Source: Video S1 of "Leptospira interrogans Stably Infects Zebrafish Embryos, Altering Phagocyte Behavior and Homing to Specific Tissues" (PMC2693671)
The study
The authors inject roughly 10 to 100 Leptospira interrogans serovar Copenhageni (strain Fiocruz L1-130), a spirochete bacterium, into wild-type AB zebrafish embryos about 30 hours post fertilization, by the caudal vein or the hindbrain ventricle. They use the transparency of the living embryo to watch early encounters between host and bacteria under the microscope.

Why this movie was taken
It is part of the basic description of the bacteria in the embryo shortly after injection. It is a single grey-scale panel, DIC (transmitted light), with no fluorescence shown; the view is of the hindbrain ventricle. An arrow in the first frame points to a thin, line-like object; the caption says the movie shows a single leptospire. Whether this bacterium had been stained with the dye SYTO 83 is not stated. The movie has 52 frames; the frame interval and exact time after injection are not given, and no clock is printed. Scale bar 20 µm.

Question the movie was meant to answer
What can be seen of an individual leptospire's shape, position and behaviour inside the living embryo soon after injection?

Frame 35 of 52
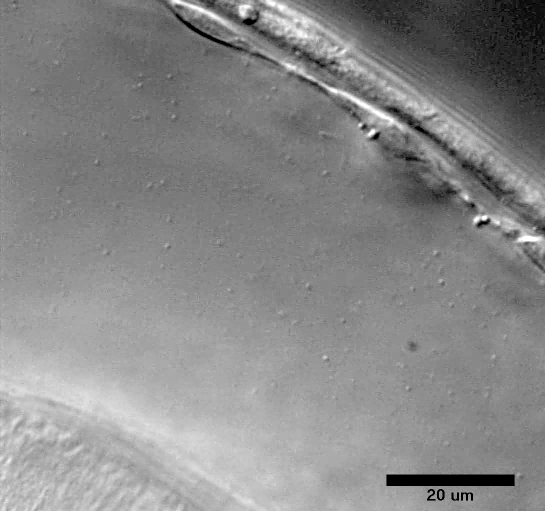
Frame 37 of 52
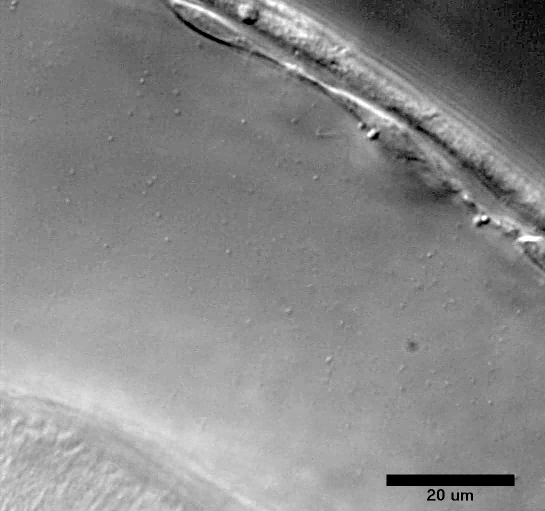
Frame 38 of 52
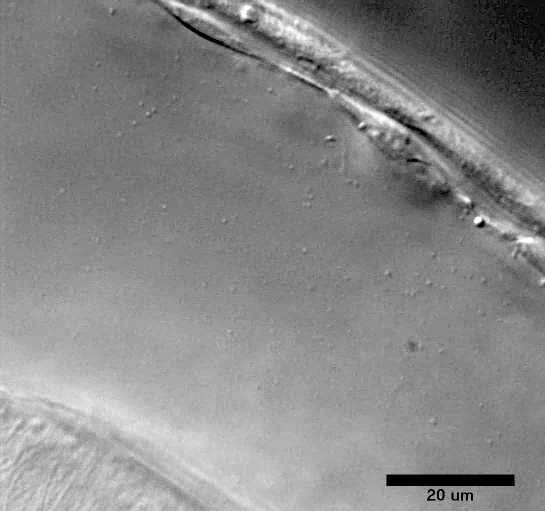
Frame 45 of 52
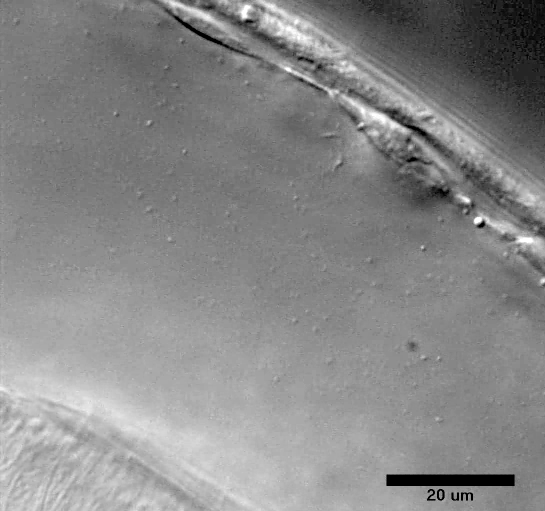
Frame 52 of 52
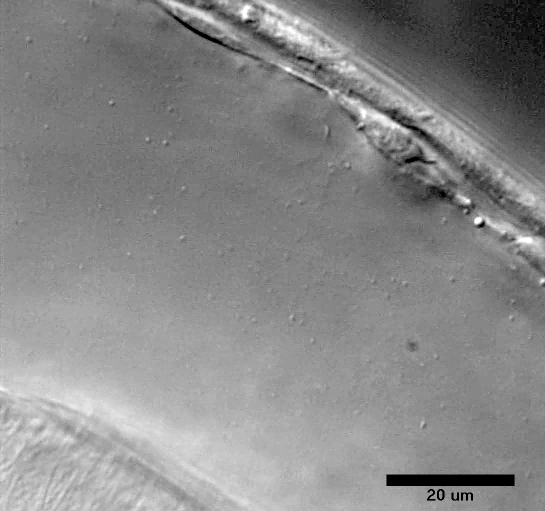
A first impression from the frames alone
A short arm of the filament swings through repeated quarter-turns while the filament makes no headway. Seen: an arm of about 3 µm alternates between level bar, dot and steep bar (level at 45, 49 and 50, steep at 52), while its centre shifts by only about 1 µm. The covering and the bright bead on the lining stay equally sharp. Established: periplasmic flagella make leptospire ends gyrate, and a cell whose two ends turn symmetrically does not advance (PMC4820103). Inference: this could be active gyration without translation, which is directly relevant to whether leptospires stay motile in the host. Thermal wobble of a flexible, held cell is not excluded.

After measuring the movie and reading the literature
A bacterium's tip wobbles without moving away
In one movie, the end of one Leptospira cell beside the wall of a fish brain cavity changes direction while staying in place, but only 2 of 14 frames show it turned a clear quarter-turn, the source paper already describes spinning and bending for this video, and thermal jostling is not ruled out.

The tests that would settle the cause, a known frame interval and killed or motor-mutant cells, are missing and cannot be supplied from this movie. What follows concerns one object in one movie.

The first reader saw a short arm of a leptospire, beside the hindbrain ventricle lining, swing through repeated quarter-turns without headway. The arm is real: a rod template found it in every frame from 27 to 52, and none of 2,574 blank-water windows gave a steep bar like those in frames 48 and 52. Its centre scatters by 0.4-0.5 µm with almost no trend, tissue moves 0.15 pixel or less, and fixed structures keep nearly the same contrast apart from a 10% fall in the bead. The arm reorients in place, and the earlier refocusing does not explain it.

'Repeated quarter-turns' is too strong. The arm is steep in 2 of 14 frames: one swing out and back, and one at the last frame. Elsewhere it lies within about 30 degrees of level or is a spot without usable direction. Five filter settings agree. Milder wobble already runs through frames 27-37.

The cause is untested. Drifting granules serve as a thermal yardstick, spreading as Brownian particles should. The arm makes 3 of 18 one-frame steps of 60 degrees or more. A stiff arm of 3-4 µm should do so in at most about 8% of frames if free and under 0.4% if hinged, which favours active motion. But a free 2 µm piece would do so in 5-24%, the large steps all come after frame 47, and neither arm length, granule size nor anchoring is well known. Reported end gyration of about 50 turns per second should also smear the arm unless exposure was only milliseconds. An active contribution is about an even bet.

None of the four other movies, as sampled, shows a free leptospire, so the behaviour can be neither repeated nor controlled.

The source paper, the nearest known work, already says that extracellular organisms showed the 'flexing, bending and spinning' motility known in vitro, citing this video; Figure 1 carries a still. It measures no angles and does not mention lack of headway. Rotation without migration in leptospires with symmetric ends is established in vitro. What remains is a measured example, in one embryo, of a behaviour already described.

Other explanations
1) Thermal wobble of a flexible, loosely held cell, about 0.4. FOR: granules spread as in Brownian motion, 4D*dt 0.6-0.9 µm² per frame; with assumed granule size 0.3-0.7 µm, a free 2-3 µm rod makes median steps of 12-36 degrees, covering the observed 22-29. AGAINST: stiff 3-4 µm or hinged arms should make median steps of 4-11 (hinged) or 8-22 (free) degrees. The result depends on granule size, arm length and anchoring, none measured well.
2) Focus change making different parts visible. FOR: focus was moved before frame 39 and bead contrast falls about 10% within 39-52. AGAINST: level-steep-level at 47-49 occurs with fixed structures almost unchanged. About 0.05 for that sequence.
3) Passing granules. FOR: the dots in 38, 40, 41 could be granules. AGAINST: 0 of 2,574 blank windows gave a comparable steep bar. About 0.05 for frames 48 and 52.
4) Two leptospires or a host-cell process, about 0.15, compatible with any of the above. Bars, shaft and a faint foot appear together in 26-31 and 42-50; identity is not tested.

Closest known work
NEAREST: PMC2693671 (opened), the source paper, reports spinning, bending and flexing in this very video. Left as new: only the angle and position measurement in one cell.
PMC8837006 (opened, passages): leptospires with symmetric ends rotate without net migration; end gyration about 50 Hz. Same idea in vitro; here in an embryo with end shapes unresolved.
PMC4820103 (opened, passages): states that symmetric rotation gives non-translational motility, so the first reader's citation is sound; also about 2% of fliM-mutant cells had a small hook with slow sporadic rotation, so slow turning need not mean normal motility.
PMC7419657 (opened, passages): swimming, adhered and crawling leptospires on cultured kidney cells. Not in an embryo.
PMC7434897 (opened, passages): one end in agar increases reversals, in vitro.
PMC4256284 (not opened, listing only): bioluminescent leptospires in live mice.

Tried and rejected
A check used a rod template with inverted DIC shading and a plotting offset; discarded and refitted. Second-moment angles were contaminated by the lower bar and not used. A first reading of the granule spread (1.2-1.8 µm², used for predictions) was too high; predictions rerun at the fitted 0.6-0.9. Shared drift and duplicate frames in 39-52: none. Periodicity: not attempted, too few resolved frames and no interval. The thermal model is a free or hinged stiff rod, not a flexible cell.

